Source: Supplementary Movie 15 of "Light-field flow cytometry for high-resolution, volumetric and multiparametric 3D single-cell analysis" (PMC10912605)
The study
The authors build an imaging flow cytometer in which cells carried through a microfluidic channel are lit by brief laser pulses. A microlens array forms three elemental images on one camera, from which a 3D volume can later be computed.

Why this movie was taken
It tests a dual-snapshot scheme on Jurkat cells (human T lymphocyte line). The system can place several illumination pulses within one camera exposure; we take dual-snapshot to mean two, so one frame may combine two moments. Cyan is the nuclear label (516-nm fluorescence; probably SYTO16, the nuclear dye used for Jurkat cells elsewhere in the paper). Drug treatment, if any, is not stated. These are light-field camera images, not reconstructed volumes. Each frame holds three views of the same field, two above and one below, so one object can appear in all three; partial signal at the edges is not explained. The printed clock runs from 0.000 to 0.120 s; the usual camera rate is 200 frames per second. Some frames in the file are repeats. Scale bar 10 µm.

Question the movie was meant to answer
How many flowing nuclei does each camera frame capture with this scheme, and how do they look in the three views?

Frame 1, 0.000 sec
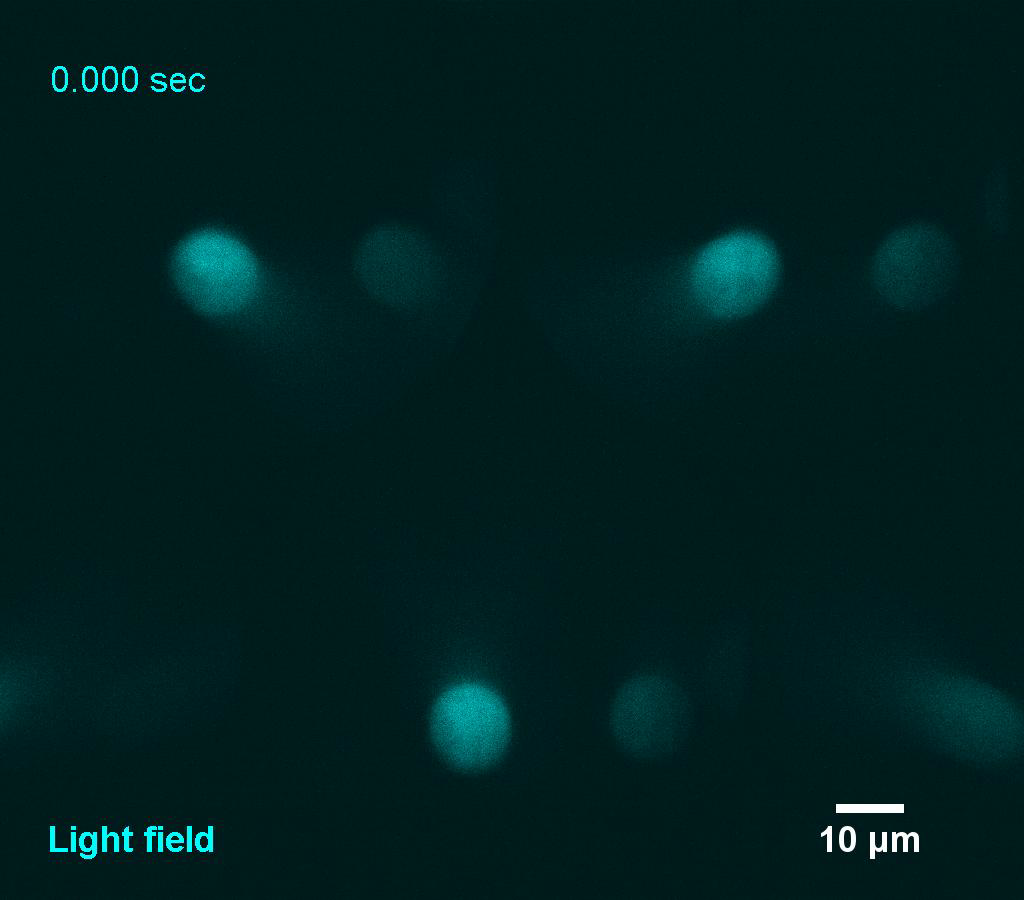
Jurkat cells are human leukaemic T lymphocytes that grow in suspension, so flow carries them as separate, rounded cells. As in other lymphoid cells, a large nucleus fills much of the cell, leaving a thin rim of cytoplasm. The label, probably SYTO16, crosses membranes and brightens on binding nucleic acid, so it reports mainly the DNA-rich nucleus; the cytoplasm and cell surface go unseen. The experiment asks how many such nuclei one exposure captures when two light pulses may fall within it.

At the start, each of the three views holds one strongly and one weakly fluorescent nuclear image, so there are two clear nuclear images in the field, not six nuclei. A third, barely detectable sliver lies at the field edge in every view, probably another cell cut off by the edge. The two clear images are compact and nearly round, about 12–13 µm across, with no visible fragmentation or separated chromosome masses. Their outlines tilt differently between views, which reflects viewing angle more than nuclear shape.

The pair lies about 26 µm apart in every view. It could be two cells, or one cell caught twice as flow carried it between pulses. The several-fold brightness gap exceeds the twofold DNA difference between G1 and G2, so dye uptake or unequal illumination probably contributes. This frame alone cannot decide between them.

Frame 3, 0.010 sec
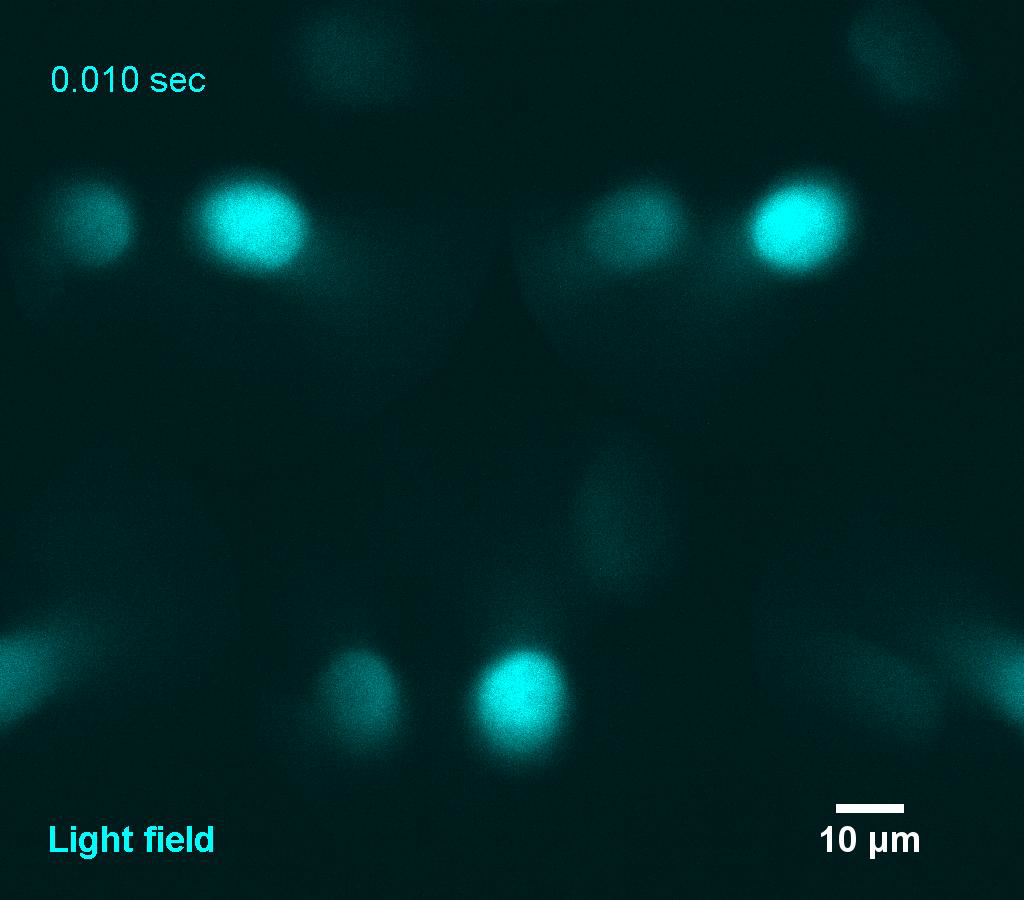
Flow is probably carrying new Jurkat cells into the field with each exposure. Nuclear fluorescence drops by 0.005 s and then rises past its starting level by 0.010 s, far too fast for DNA synthesis or dye uptake, and the shift in view-to-view offsets implies a different depth.

The field now holds three nuclear images: a bright one, a dimmer one 24 µm away, and a faint, diffuse one about 25 µm to the side. The faint nucleus stretches differently in each view, suggesting defocus or oblique viewing rather than mitosis.

Each exposure contains an aligned pair, spaced 26, then 21, then 24 µm, with near-matching depth within the pair. This favours one cell caught twice, its spacing varying with flow speed. The brighter member switches sides after 0.000 s, yet each time it is the one nearer the middle of the field. Light that is strongest at the centre would do this to one cell caught at two positions, so the switch does not argue against double exposure, although two neighbouring cells remain possible. The third image has no clear partner; its other position probably falls outside the field, leaving two or three cells.

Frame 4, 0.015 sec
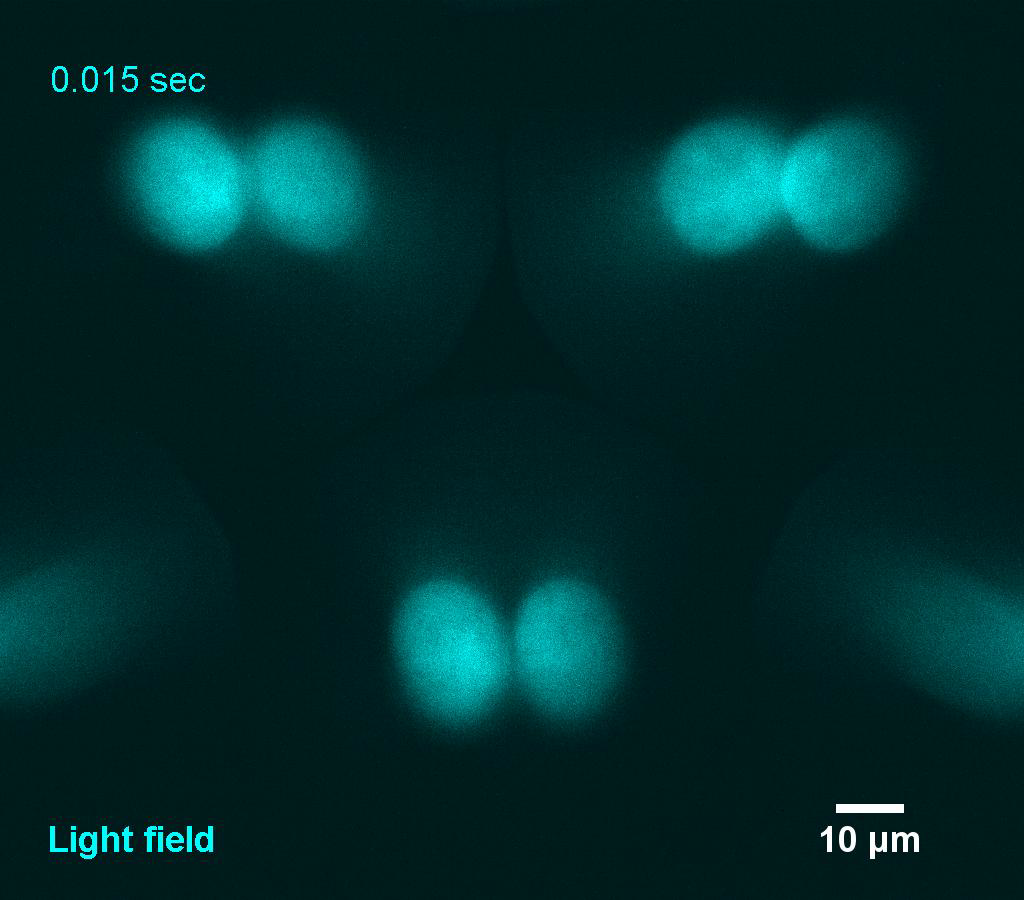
Flow has probably brought a different cell or pair of cells into view within 5 ms, because both nuclei from 0.010 s and the faint third one are gone. Two larger nuclear images, about 16–18 by 20 µm, now lie 17–18 µm apart. Shorter offsets between views place them at a different depth from the last pair, so defocus probably enlarges them, although a large nucleus is possible. Neither shows chromosome masses or fragments.

The two images match closely in size, depth, outline and nearly in brightness. This fits one nucleus caught by both pulses, perhaps in a slower part of the flow, but a pair of touching cells or recent daughters would also fit. Their meeting edges do not prove contact, since two pulses can overlay successive positions of one cell.

The pair straddles the middle of the field, so light that peaks there would reach both positions almost equally. That explains why these two images match in brightness while the earlier, off-centre pairs did not, without any difference in DNA. The frame captures two nuclear images, from one or two cells.

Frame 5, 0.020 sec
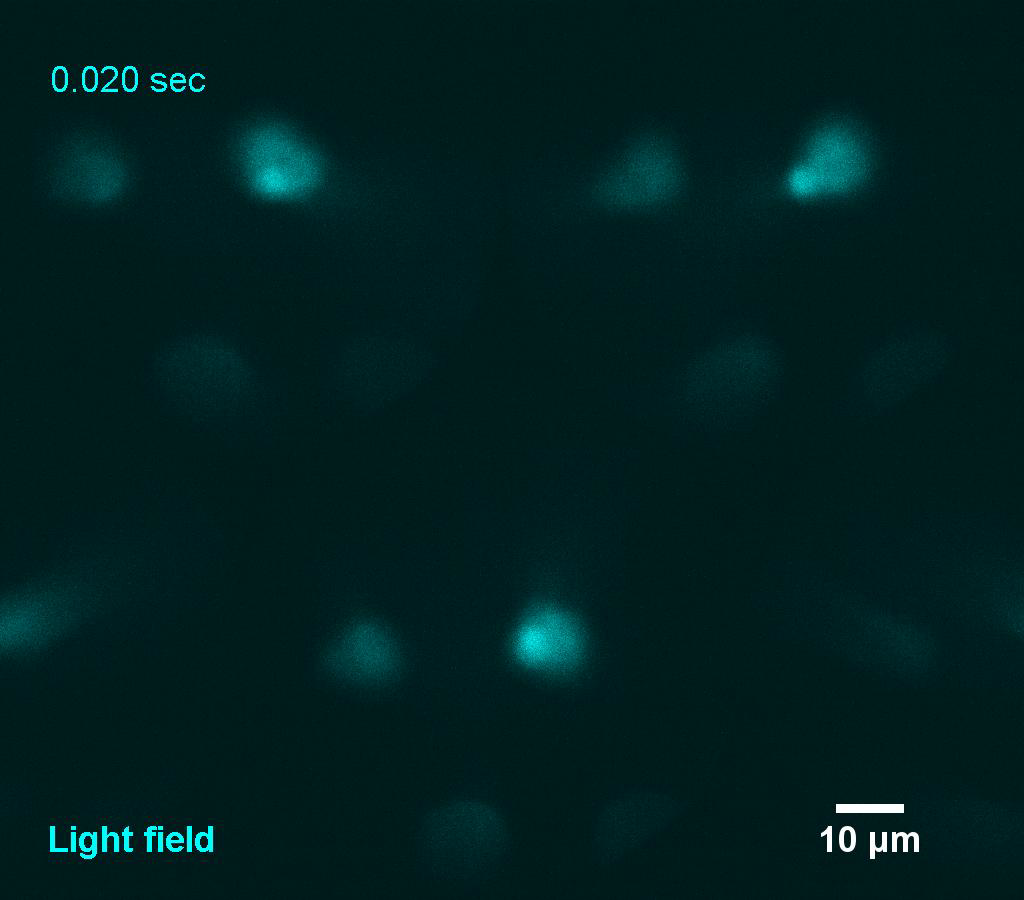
Flow has replaced the large pair within 5 ms, and the field now appears to hold two Jurkat cells, each probably caught twice. Four nuclear images recur in all three views: a bright nucleus with a dimmer partner 27–28 µm away, and beside them a much fainter pair 25–26 µm apart. Each pair shares a depth that differs from the other's, and both lie along the same axis, as two cells moving at similar speeds between pulses would. Four separate cells remain possible.

The brighter member is on opposite sides in the two pairs, but each time lies nearer the middle of the field, so uneven illumination probably sets brightness. The lateral pair is fainter as a whole, so light may also fall off across the channel, or that cell took up less dye.

The brightest nucleus carries a compact bright spot, apparently at a different depth from the rest. It could be condensed chromatin, a nuclear fragment or an overlapping particle. The dim partner has the same two-part outline, with its brighter part on the same side though more blurred, which supports one cell carrying that spot through both pulses.

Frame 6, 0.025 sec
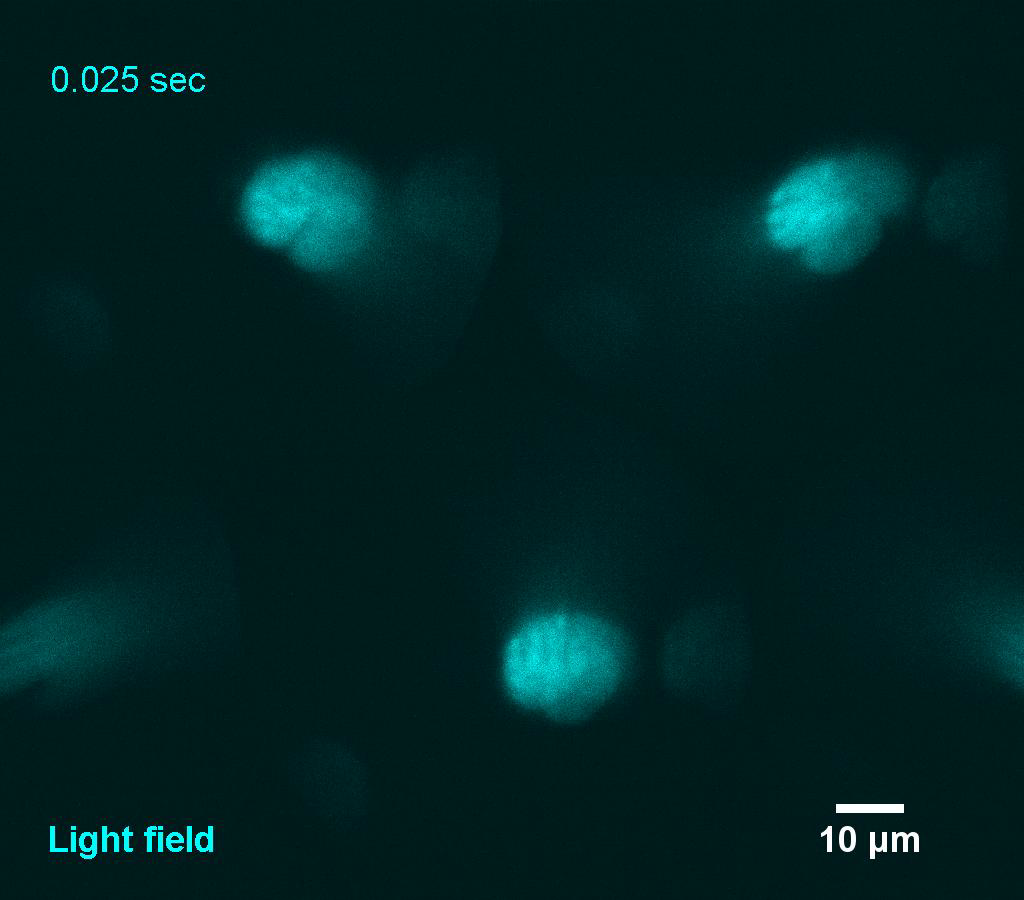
Flow has replaced both earlier cells or pairs within 5 ms, bringing in an unusually large, bright nuclear body about 18–20 µm long, more than one typical Jurkat nucleus. It is notched and has at least two dimmer lobes. The lobes shift relative to the brightest part between views, so they sit at different depths. It may be a deeply lobed or polyploid nucleus, or a small clump of cells travelling together.

Parallel dark grooves cross the brightest part, but they change direction from view to view, so they may be nuclear folds seen obliquely or an optical effect rather than separated chromosomes.

A much dimmer nuclear image lies about 21 µm along the usual pair axis, farther from the field centre and partly cut off by the field edge. Where it can be seen it repeats the lower notch and mottled texture of the large body, and it is about tenfold dimmer, so it is probably the same lobed body at the other pulse. That makes the lobes real rather than two overlaid positions of one slow cell. A third, barely visible image about 39 µm away has no clear partner, which may lie outside the field. The frame captures three nuclear images, probably from the lobed body twice and one further cell.

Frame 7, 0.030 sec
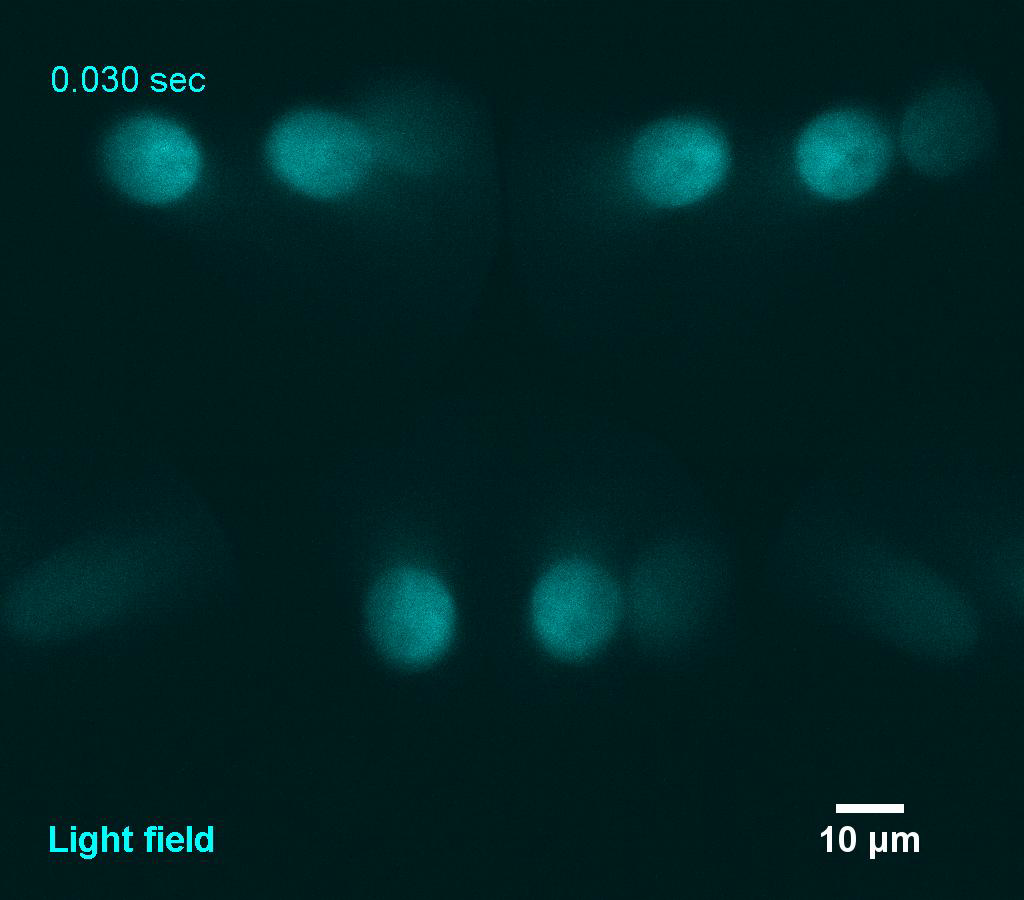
Flow has cleared the large lobed nuclear body within 5 ms, and the cell or cells now in view have ordinary, smooth Jurkat nuclei. Two similar, nearly equally bright nuclei, about 13–15 µm across, lie 24–25 µm apart in all three views. Their nearly identical offsets between views place them at about the same depth, as expected if one cell was caught twice. Both have a slightly dim central patch, perhaps nucleolar or less dense chromatin, and their internal patterns correlate at 0.7–0.8, against about 0.4 for nuclei from different exposures. Shared chromatin texture makes one cell caught twice much the likelier reading, although two similar cells remain possible. Neither shows mitotic chromosome masses or fragments.

Their facing sides are slightly brighter in some views, supporting an illumination peak between them rather than unequal DNA content.

A fainter nucleus lies about 15 µm from one member. A second exposure 24 µm inward should fall largely in the dark gap, but none appears; any partner is probably outside the field. The frame therefore captures three nuclear images, probably from two cells, possibly three.

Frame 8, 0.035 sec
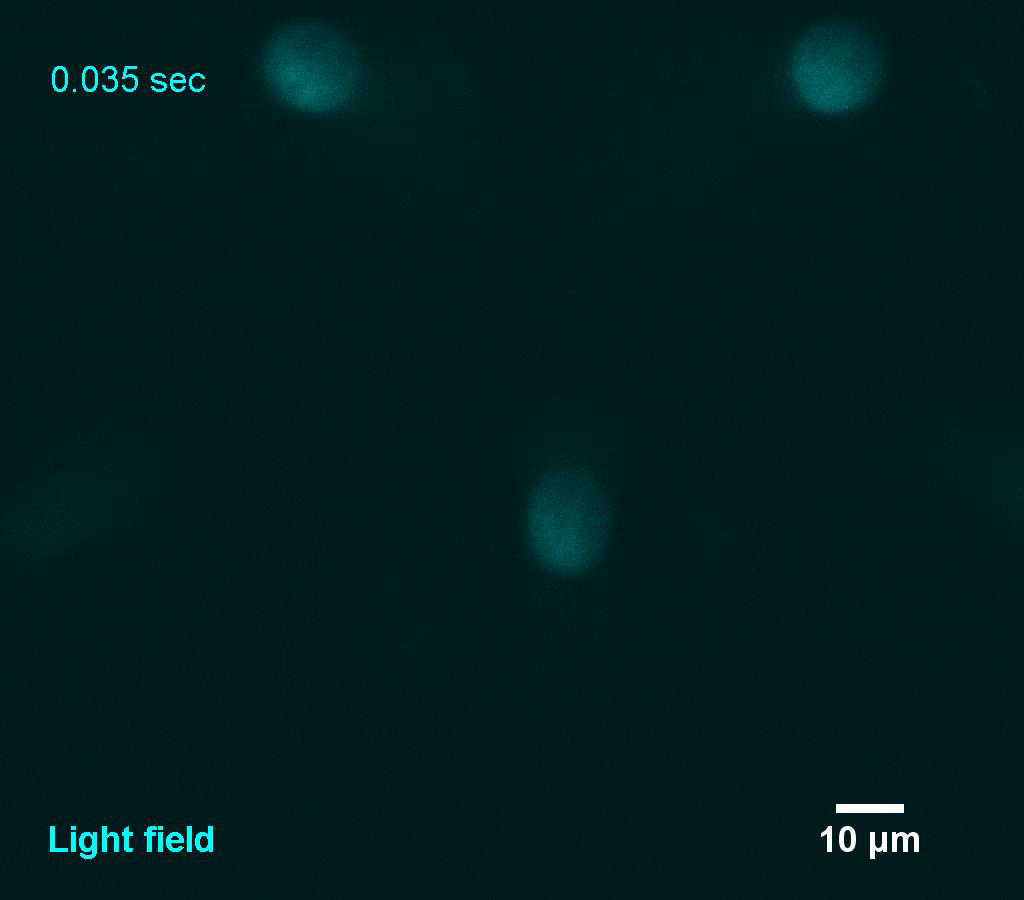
Flow has cleared the previous pair within 5 ms, leaving one clear Jurkat nucleus, the lowest count so far. It is smooth and about 13–14 µm across in the upper views, with no lobes, fragments or separated chromosomes. It looks taller in the lower view, which probably reflects viewing angle. Its offsets between views nearly match those of the last pair, so this cell travels at a similar depth, but on a path about 13 µm to the side.

The nucleus is noticeably dimmer than that pair and brightest on the side facing the field centre, so weak illumination near the edge may explain more than low DNA content or poor dye uptake.

No second exposure appears inward, where light is strong. About 21 µm outward along the pair axis, however, all three views hold a barely detectable sliver, cut off by the field edge and more than tenfold dimmer, about what weak light at that position would give. The cell was therefore probably caught twice, with its other position almost out of the field. Not every cell yields two usable nuclear images.

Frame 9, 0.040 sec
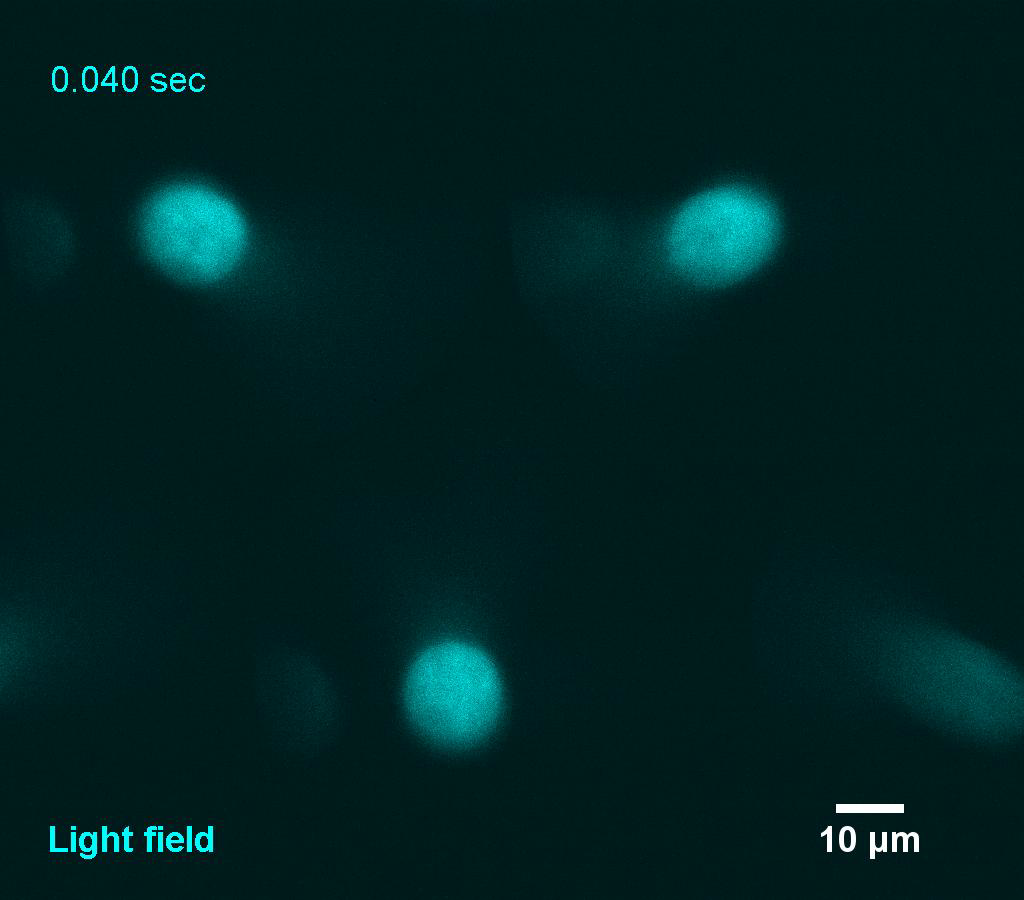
Flow has replaced the lone dim cell with a different, strongly fluorescent Jurkat cell within 5 ms. The new nucleus lies at a similar depth but about 25 µm to the side of the last cell's path, a jump unlikely for one cell in laminar flow. It is smooth, about 15–17 µm across and at the larger end of those seen, with faint internal mottling that could be nucleoli or uneven chromatin. It shows no mitotic chromosomes or fragments. The haze beside it points inward in every view, so it is probably optical rather than leaked DNA.

A very faint nucleus lies about 23 µm away along the usual pair axis in all three views, at nearly matching depth. This fits a second exposure of the same cell near the field edge, where illumination is probably weak. Its outline is too dim to establish identity, so a second, poorly labelled cell remains possible. The frame captures two nuclear images, most likely from one cell.

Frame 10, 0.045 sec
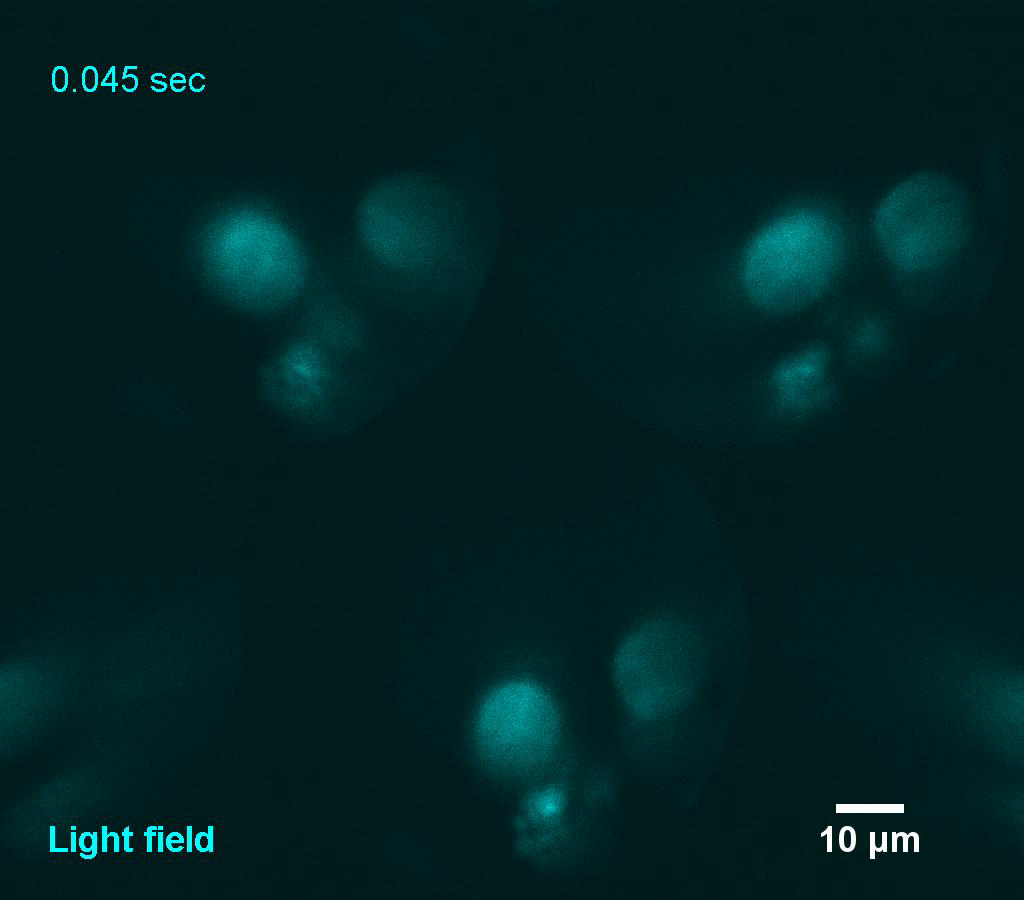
Flow has replaced the single bright cell within 5 ms, bringing in two intact Jurkat nuclei and, beside them, an irregular nuclear body that may come from a dying cell. The intact nuclei are smooth and about 13–16 µm across. Their spacing changes from about 22 to 19 µm between the upper views, so they lie at different depths, and the line between them is tilted off the usual pair axis. They are therefore two cells, not one caught twice. Their brightness gap is only about twofold although one lies much farther from the field centre, so the outer nucleus is probably the more strongly labelled.

The third body is smaller, about 9–11 µm, and broken into bright grains and dim gaps in all three views, so the texture is probably real. Apoptotic chromatin condensation and fragmentation would look like this, but mitotic chromosomes or debris remain possible. A faint patch about 9 µm away lies at another depth; it may be a separate fragment.

A dim, rounded image lies partly behind the outer nucleus, about 21 µm from the brighter one along the pair axis, where that cell's second exposure should fall. The frame captures two intact nuclei, probably one of them twice, plus fragment-like material, from at least two cells.

